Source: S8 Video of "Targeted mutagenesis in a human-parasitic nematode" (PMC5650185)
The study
The authors inject CRISPR-Cas9 components into free-living adult females of the parasitic nematode Strongyloides stercoralis to target unc-22, the gene for the large muscle protein twitchin, and examine the movement of their descendants, including after passage through gerbil hosts. One of their tests is exposure to nicotine, an acetylcholine receptor agonist.

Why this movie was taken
It is the wild-type control for the nicotine test on free-living adults, for comparison with adults descended from unc-22-targeted worms. It shows one wild-type free-living adult female (label in frame: "wild-type adult") after 8 min in 1% nicotine solution. In this assay worms are placed on an agar chemotaxis plate, the drop is left to dry, nicotine solution is pipetted onto them, and they are scored under a dissecting microscope. Greyscale transmitted-light image, no fluorescent marker; single panel with a round field of view. The file has 300 frames; the frame interval is not stated and no clock is printed. Scale bar (lower right) 100 µm.

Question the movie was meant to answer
What posture and movement, if any, does a wild-type adult female show after 8 min in nicotine?

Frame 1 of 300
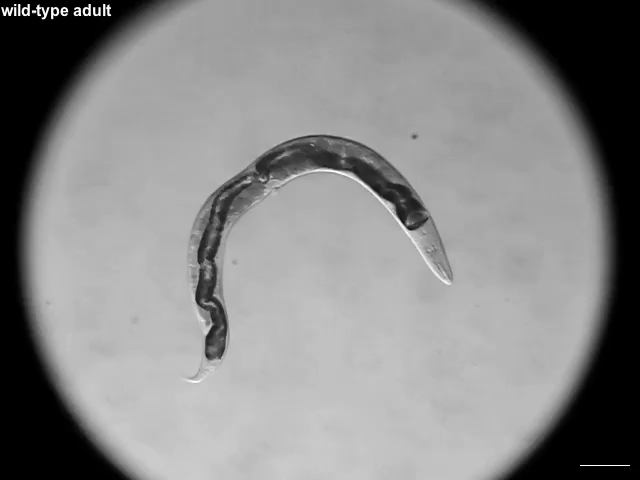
This free-living *Strongyloides* adult female moves with body-wall muscle that runs lengthwise beneath the cuticle and pulls against a pressurised body cavity. Motor neurons release acetylcholine to contract muscle on one side while the opposite side relaxes, and this alternation normally sends bends along the body. Nicotine bypasses that patterning by opening acetylcholine receptors directly. In *C. elegans*, sustained activation depolarises muscle and keeps it contracted, giving rigid paralysis. Twitchin, the giant sarcomere protein encoded by unc-22, helps regulate contraction and relaxation there; worms lacking it twitch in nicotine instead. This wild-type female, with normal twitchin, sets the baseline for comparison.

After 8 min in nicotine, she holds one broad C-shaped bend, with a sharper hook at the fine tail tip, rather than the several alternating bends of a crawling wave. The clear, blunt end is the head, housing the pharynx ahead of the dense, dark intestine. A notch on the concave side near mid-body is probably the vulva, which would make the bend ventral. The outline is smooth and the gut is intact, so there is no sign of gross damage. The posture fits unequal tonic contraction, but a single frame cannot separate paralysis from a pause or a slow bend; later frames must show whether the posture persists.

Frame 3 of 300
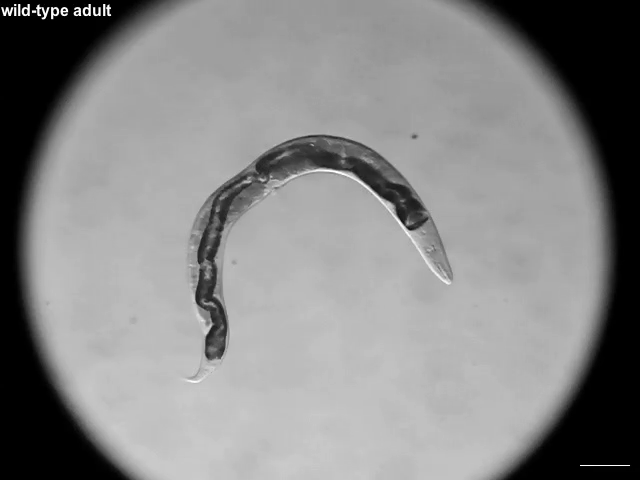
The female's body-wall muscle produces no visible change in shape over these two frame steps. Head, mid-body bend and hooked tail keep their positions, no bend travels along her, and the intestine keeps the same kinks, so neighbouring body regions are not visibly shortening or lengthening. The clear pharyngeal region also looks the same, with no obvious pumping.

This fits muscle held at steady tension by nicotine, with twitchin-containing sarcomeres not breaking into visible twitches. Stillness alone does not reveal tension, though: a resting or flaccid worm could look the same. With the frame interval unknown, the stretch may also be too brief to catch a slow bend or intermittent twitches, so paralysis remains the likely reading but is not yet shown.

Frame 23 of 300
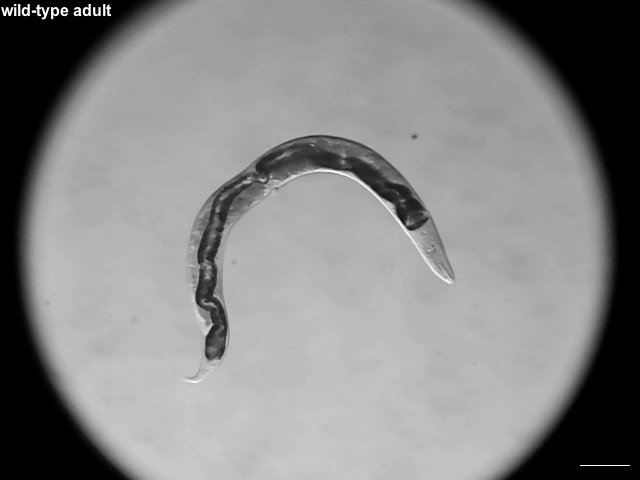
The female keeps her trunk locked in the same C-shape while the head end eases outward, the tip shifting by about 4 µm. The tip edges away from the inside of the bend and keeps going through the whole interval, somewhat faster at first. The neck behind it moves by less than half a micrometre, so this is a bend within the head and not a shift of the whole worm or the stage. The mid-body curve, the intestinal kinks and the tail hook hold, so no bend travels between the two ends.

A small, slow, one-way creep differs from the repeated flicker expected of twitching muscle. It probably reflects a slight change in the balance of tension between dorsal and ventral muscle in the head, although passive settling in the nicotine film could also move so light a tip. The longer hold of the trunk strengthens the case for paralysis with intact twitchin, but this wild-type worm is nearly immobile rather than perfectly still.

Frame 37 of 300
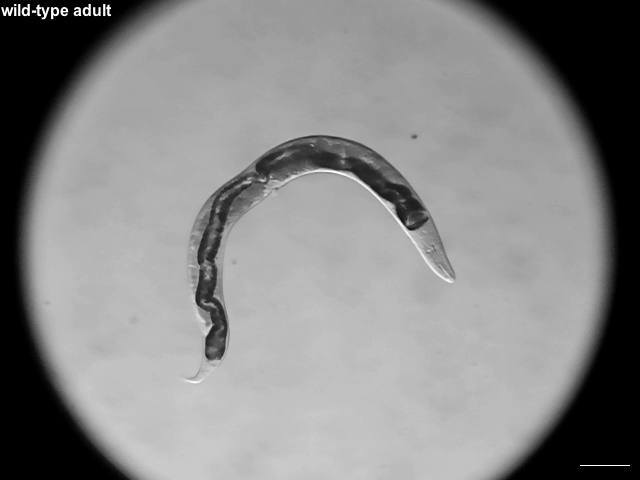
The female's body-wall muscle still holds the C-shaped posture along the trunk, and the head keeps easing outward, the tip gaining another 2–3 µm. This continues the earlier creep without a break: the head turns a further 2° or so against a neck that stays put. No bend follows it along the body; the mid-body curve, intestinal kinks and tail hook move by less than a micrometre.

A head making exploratory bends would swing back and forth. This slow one-way drift is more like a slight easing of muscle tension on the inner side of the bend, or passive settling, and the images cannot tell these apart. The wild-type muscle shows no repeated twitching. The pharynx shows no clear pumping, and no egg appears at the probable vulva, so these muscles also give no visible sign of rhythmic activity.

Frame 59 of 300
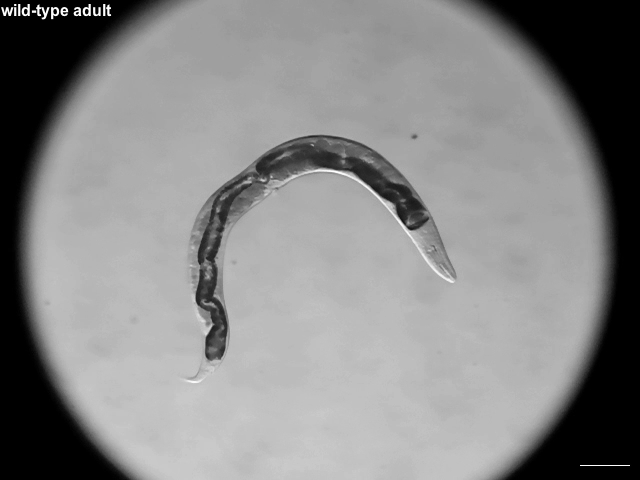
The female's head stops bending outward relative to her neck, while her body as a whole makes a very small shift. The bend at the head changes by less than 1°, so the earlier creep within the head is fading. The tip still gains about 2 µm, roughly half of it because the neck and anterior trunk slide outward by about 1 µm, beginning near frame 50. A bend that slows and stops fits residual tension easing, or the head settling in the fluid, better than renewed motor drive.

Most of the trunk takes part in the slide, and the posterior part first creeps slightly tailward and then returns. All these shifts are around a micrometre, and the C-shape is kept. A slight movement of the fluid film or stage could produce this as well as weak muscle activity. The intestinal kinks, the pale rounded gonad or egg outlines beside the gut and the tail hook keep their arrangement, so no strong local contraction is squeezing them. Pharyngeal detail does not alternate as pumping would. The continued hold supports nicotine paralysis without twitching in this wild-type worm, although muscle tension itself remains unmeasured.

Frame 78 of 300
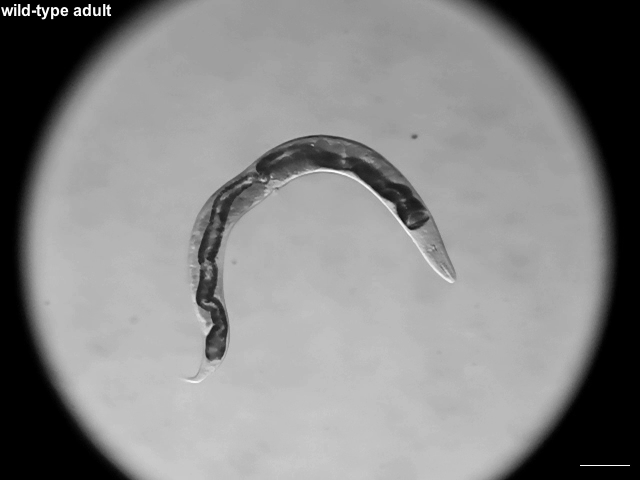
The female's head begins to turn back toward the inside of the C while her body-wall muscle holds the trunk in the same posture. The turn is slight, about 2°, and starts near frame 69. The tip itself barely changes place, because the neck slides outward by about another micrometre and offsets it. The outward easing seen so far has therefore ended and is starting to reverse, so tension on the concave side of the head is probably rising slightly, or easing on the opposite side, though the fluid film could still contribute.

The gut kinks, the rounded gonad or egg outlines and the tail hook stay within a micrometre of their places, so no strong local contraction is displacing the organs. Repeated twitches, as expected if twitchin were missing, would have shown as sudden jumps somewhere along the body, and none appears from one frame to the next. The longer hold adds weight to sustained nicotine paralysis over a brief pause, but still cannot tell rigid muscle from slack.

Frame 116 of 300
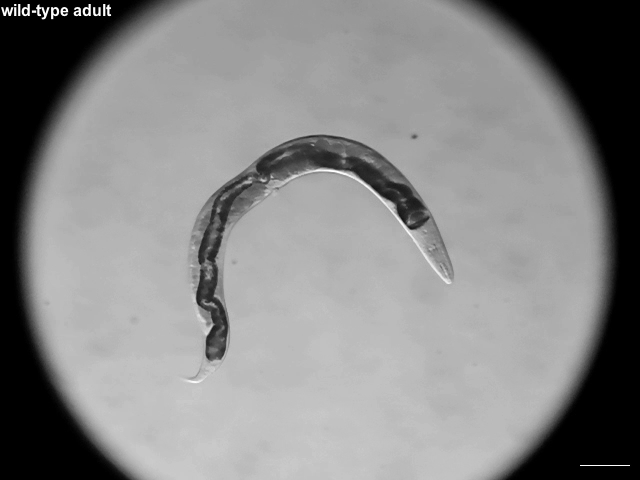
The female's head bends steadily back toward the inside of the C, while body-wall muscle elsewhere holds its posture. The tip travels inward by roughly 6 µm as the head turns through 7–8°, undoing most of the earlier outward creep. The neck behind it does not follow, so the bend arises within the head rather than from movement of the worm or stage.

This reversal makes one-way settling a poorer explanation. A weak contraction of head muscle on the concave side, or easing on the opposite side, is more likely, though a shift in the fluid film could still nudge the tip. In *C. elegans*, head muscle receives its own input from SMD motor neurons near the nerve ring [PMC6010301], so a little residual control there is plausible. The pharyngeal detail also looks different, probably from a slight change in head tilt or focus, not clear pumping.

No bend spreads to the trunk and no repeated twitch appears, so the wild-type response looks like near-complete paralysis with small residual head movement.

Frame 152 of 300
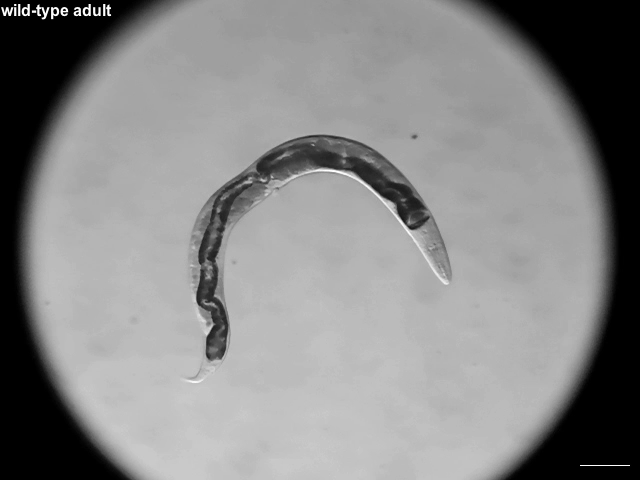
The female's head bends about 5 µm further toward the inside of the C, continuing the same slow movement and carrying the tip past the position it held at the start, while the rest of her body-wall muscle holds its posture. The mid-body curve, gut kinks and tail hook stay within a micrometre of their places, so the bend remains confined to the head and does not start a crawling wave.

One continuous inward turn after the earlier outward creep fits a slow shift in the balance of head-muscle tension, with the concave side probably pulling slightly harder or the opposite side easing. Overshooting the starting position makes simple recoil less likely, but movement of the fluid film remains possible. The slowness argues against twitching, and the posterior body shows no repeated flicker. Pharyngeal detail near the mouth differs again, but probably from head tilt or compression, since no rhythmic pumping is evident. This wild-type response still looks like near-complete paralysis, with weak head movement persisting.

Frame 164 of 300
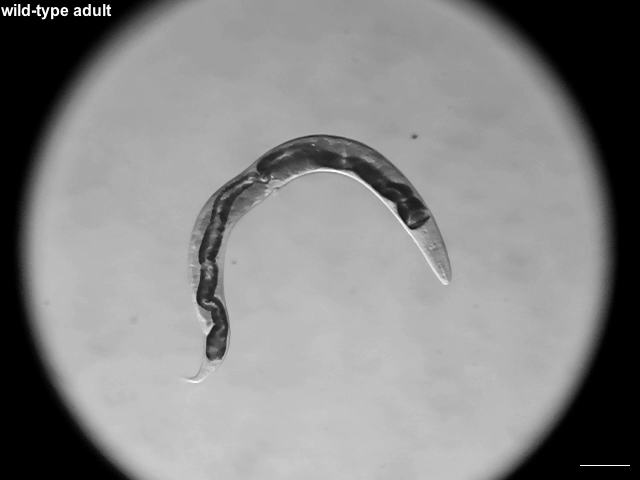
The female's body-wall muscle holds the whole body still, and the slow inward bend of the head has paused. The head tip neither bends further nor springs back over this interval, so whatever balance of dorsal and ventral tension, or contact with the fluid film, set its new position is now steady. A continuing search movement would probably have swung the head back, although the interval may be too short to show a slow one.

The mid-body curve, gut kinks and tail hook also keep their places throughout, with no jitter that would suggest twitching and no clear pumping in the pharynx. This adds modest support for sustained nicotine paralysis in muscle with normal twitchin, broken only by occasional weak head shifts. It does not show whether the muscle is rigid or slack.

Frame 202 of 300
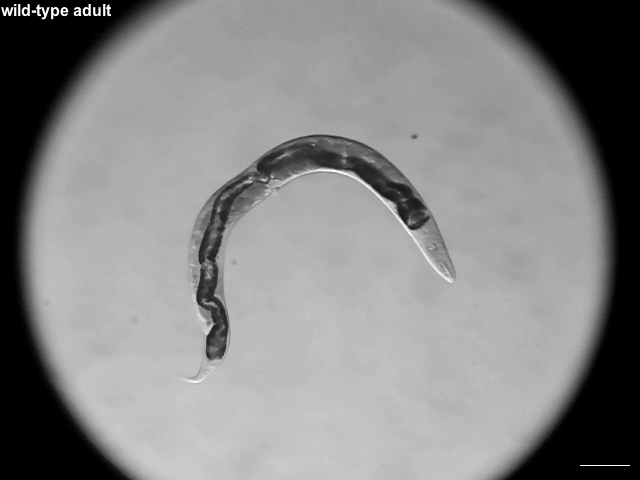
The female's head swings outward again, by roughly 12 µm at the tip, while trunk muscle keeps the C-shape locked. The head first holds nearly still, then opens steadily through the second half of the interval, so the steadiness at frame 164 was only a pause. The neck, gut kinks and tail hook shift by less than a micrometre, which places the bend within the head and rules out simple movement of the stage, and no bend passes backward.

The head has now crept outward, inward and outward again. Repeated reversals make passive settling less convincing and favour weak residual activity in head muscle: probably easing on the concave side, contraction on the opposite side, or both. A fine line near the mouth, perhaps the buccal or pharyngeal lumen, becomes clearer as the head moves, suggesting a slight roll or tilt rather than pumping.

This slow swing differs from the rapid twitching expected without twitchin. The wild-type response remains near-complete paralysis of the trunk, with feeble head movement persisting.

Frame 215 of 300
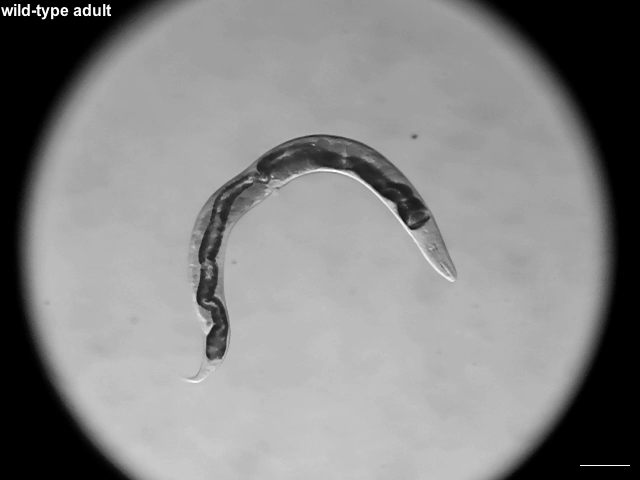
The female's head has nearly finished its outward swing, while body-wall muscle along the trunk holds the C-shape. The tip gains about another 3 µm in the same direction as before, with the head turning a further 3° on a neck that does not move. It does not spring back, so whatever change in head-muscle tension opened the bend has lasted rather than flicking on and off like a twitch.

The fine line near the mouth stays visible without opening and closing, which supports a lasting slight roll of the head over pharyngeal pumping. The gut kinks, probable vulva and tail hook keep their places, so the swing has not set off a bend along the trunk. The wild-type pattern of weak, slow head shifts on an immobile trunk continues. It fits nicotine paralysis with a little residual head activity, though drag from the fluid film could still contribute.

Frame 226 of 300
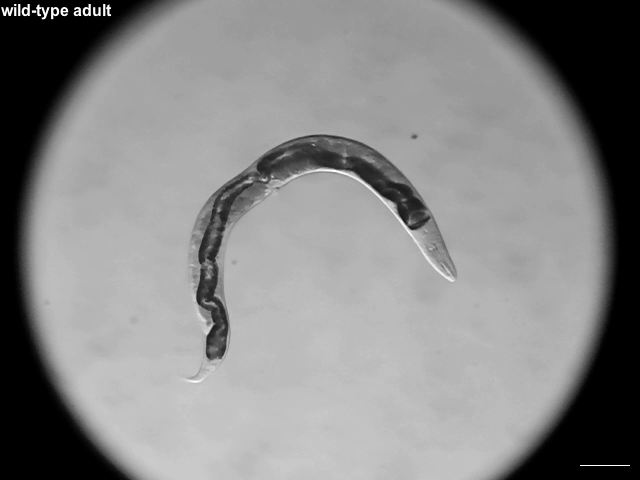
The female's body-wall muscle shows no visible movement from head to tail over this interval, and her head stays in the open position it reached by frame 215. The slight further gain seen then has stopped, with neither a return toward the inside of the C nor a new bend along the trunk. Her dorsal and ventral head muscles therefore appear to be balanced again, perhaps with the fluid film helping to hold the tip.

The fine line near the mouth stays visible without rhythmic opening, so the pharynx still gives no sign of pumping, and the gut kinks and tail hook stay in place. This is another pause between slow head shifts. It supports trunk paralysis without visible twitching in this wild-type worm, but earlier pauses ended in renewed head movement, so it does not show that the residual head activity has ceased.

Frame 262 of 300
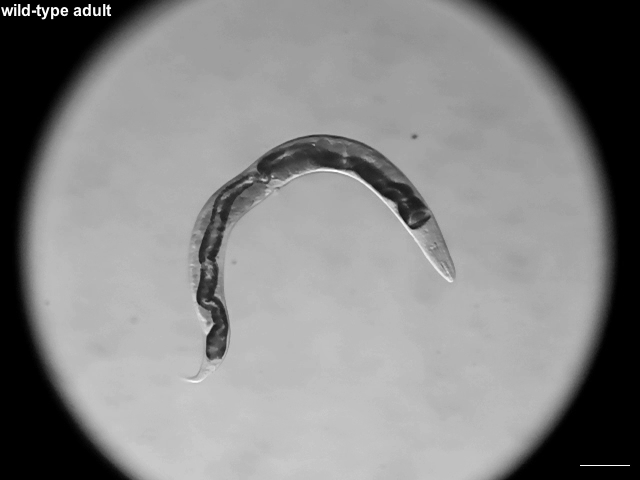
The female's head turns back toward the inside of the C, and then the front half of her trunk shifts slightly outward. The head holds its open position until about frame 235, then bends inward by about 6° relative to the neck, mostly before frame 251, carrying the tip back by about 5 µm. This is another slow reversal, probably from slightly more tension on the concave side of the head or less on the opposite side, with movement of the fluid film still possible.

From about frame 250 the neck and anterior gut move outward by nearly 2 µm, mid-body by about 1 µm and the tail hook hardly at all. Because the shift fades toward the tail, it is not stage movement alone: the C opens very slightly at its front end. Weak easing of concave-side trunk muscle could do this, as could a pull from the drying or moving fluid. The gut kinks and rounded gonad or egg outlines keep their arrangement, no bend travels along the body, and no twitch or rhythmic pharyngeal opening appears. The trunk is therefore nearly but not perfectly fixed, which still fits nicotine paralysis with normal twitchin and leaves open whether the muscle is rigid or slack.

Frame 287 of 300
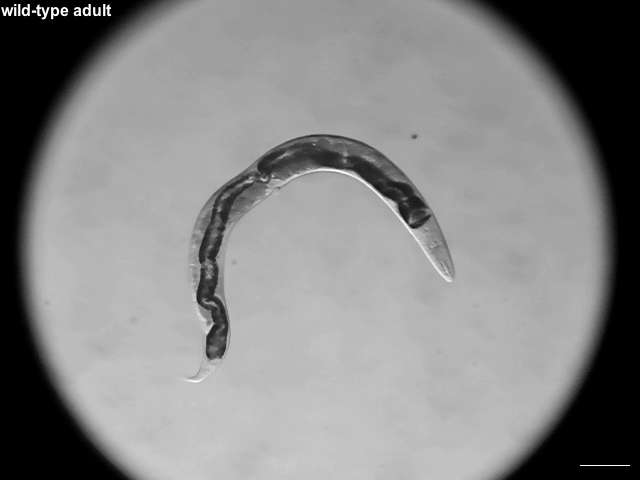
The front of the female's C continues to open very slowly while her head turns the other way. The neck and anterior gut drift outward by another 1.5–2 µm, whereas the head bends about 3° further inward, so the tip ends up about 2 µm closer to the inside of the C. Opposite movements in neighbouring regions cannot come from the stage alone; they suggest small, separate changes in tension at the head and neck, or uneven drag from the fluid. The posterior trunk and tail hook stay within about half a micrometre of their places, and the pharynx shows no rhythmic opening.

Close to the end of the recording, the wild-type response to nicotine is therefore a held C-shape, with slow, micrometre-scale shifts at the head and front of the trunk and no crawling wave or visible twitching. This fits prolonged activation of acetylcholine receptors on muscle whose twitchin is intact, with slight residual activity toward the head. Whether the muscle is rigidly contracted or slack is still unresolved: she is not touched and no tension is measured, and her body length before nicotine, which could reveal shortening, is not shown.

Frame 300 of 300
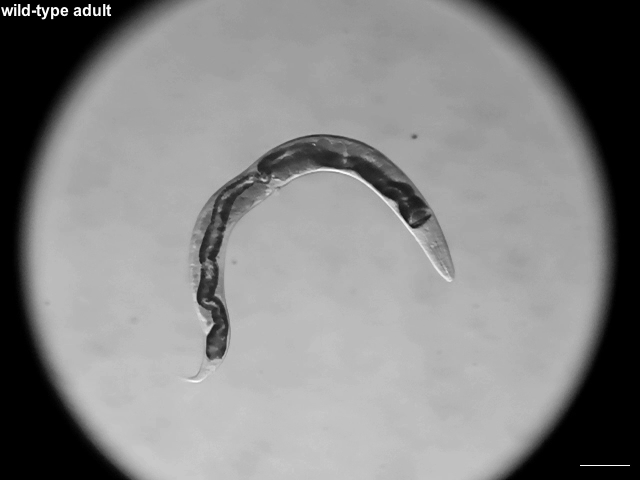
The female's body-wall muscle holds the C to the end of the recording, with only a last trace of the slow opening at the front of the trunk. The neck and anterior gut drift outward by about another micrometre, the tip stays roughly where it was, and the mid-body curve, gut kinks and tail hook hold. The tip now lies about 6 µm inward of the widest position it reached, so the head is no longer fully open. Pharyngeal detail near the mouth is slightly softer but does not alternate, so it gives no evidence of pumping.

After 8 min in nicotine, then, this wild-type adult shows a C-shape that barely changes, with no crawling wave and no visible twitching, only slow head shifts that reverse and a late opening of a few micrometres at the front of the trunk. The likely cause is persistent opening of acetylcholine receptors, which overrides the alternating dorsal and ventral drive while intact twitchin keeps the sarcomeres from twitching. The movie does not test twitchin's role itself; that needs the comparison with unc-22-targeted adults. With no touch test or pre-nicotine view of this worm, rigid and slack paralysis also remain unseparated.

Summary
Crawling depends on alternating dorsal and ventral body-wall muscle contraction driven by acetylcholine. Nicotine opens acetylcholine receptors persistently. In *C. elegans*, wild-type worms stop moving in nicotine, while worms lacking twitchin resist it and twitch more [PMC9935820]. Twitchin helps regulate sarcomere contraction and relaxation.

Eight minutes into nicotine, this wild-type female, about 1 mm long, holds a C-shaped trunk and hooked tail from frame 1 to 300, with no crawling wave or visible twitching. Her head moves most. It eases outward by about 9 µm up to frames 59–69, turns slowly inward by nearly 14 µm to about frame 164, opens again by about 16 µm by frame 226, then bends back inward from about frame 235. Late on, from about frame 250, the neck and anterior gut also drift outward by about 4 µm while the posterior trunk moves under a micrometre or so, so the C opens very slightly at its front. Slow reversals suggest weak residual muscle activity toward the head, although movement of the fluid film remains possible. Real times are unknown.

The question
A wild-type adult female shows near-complete immobility: a C-shaped trunk that barely changes, no propagated bend, no visible twitching and only feeble, slow shifts of the head and, late on, the neck. Frames 1, 59, 164, 226 and 300 show the held posture and the head's reversals. From one frame to the next, tracked points typically move by about 0.2 µm and never by more than about 1.2 µm. In the companion recording of an unc F2 adult in nicotine, body regions repeatedly jump by several micrometres or more per frame. The movie answers the posture and movement question clearly for this worm; only twitches briefer than the frame interval, or smaller than about a micrometre, could be missed.

It only partly establishes nicotine paralysis. There is no pre-nicotine view, touch test or tension measurement, so rigid and slack muscle cannot be separated. One worm cannot give response frequency, and twitchin's role requires comparing many wild-type worms with adults descended from unc-22-targeted worms.

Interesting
1. The head moves slowly while the trunk nearly holds. Head muscle may retain separate neural drive or respond less to nicotine. I am confident of the movement, because the head turns on a neck that stays put, but unsure of its cause. Head and trunk calcium imaging in immobilised worms across nicotine doses, with a killed-worm control for fluid drift, would test this.

2. The concave side carries the probable vulva, halfway along the body as expected for this stage [PMC11162604], and the gut is kinked. Stronger ventral contraction could make the C, and body shortening could buckle the gut. Confidence is low: posture may predate nicotine, the tail hooks the opposite way, and gut folds may be normal. Filming many worms before and during exposure, measuring length and bend direction, would show whether either changes.

3. The pharynx shows no clear rhythmic pumping, although its detail varies. Nicotine may suppress feeding, but non-feeding conditions, low resolution, tilt or compression could also explain this. Confidence is low. High-speed, high-magnification filming or pharyngeal electrical recordings, with and without nicotine, would test it.

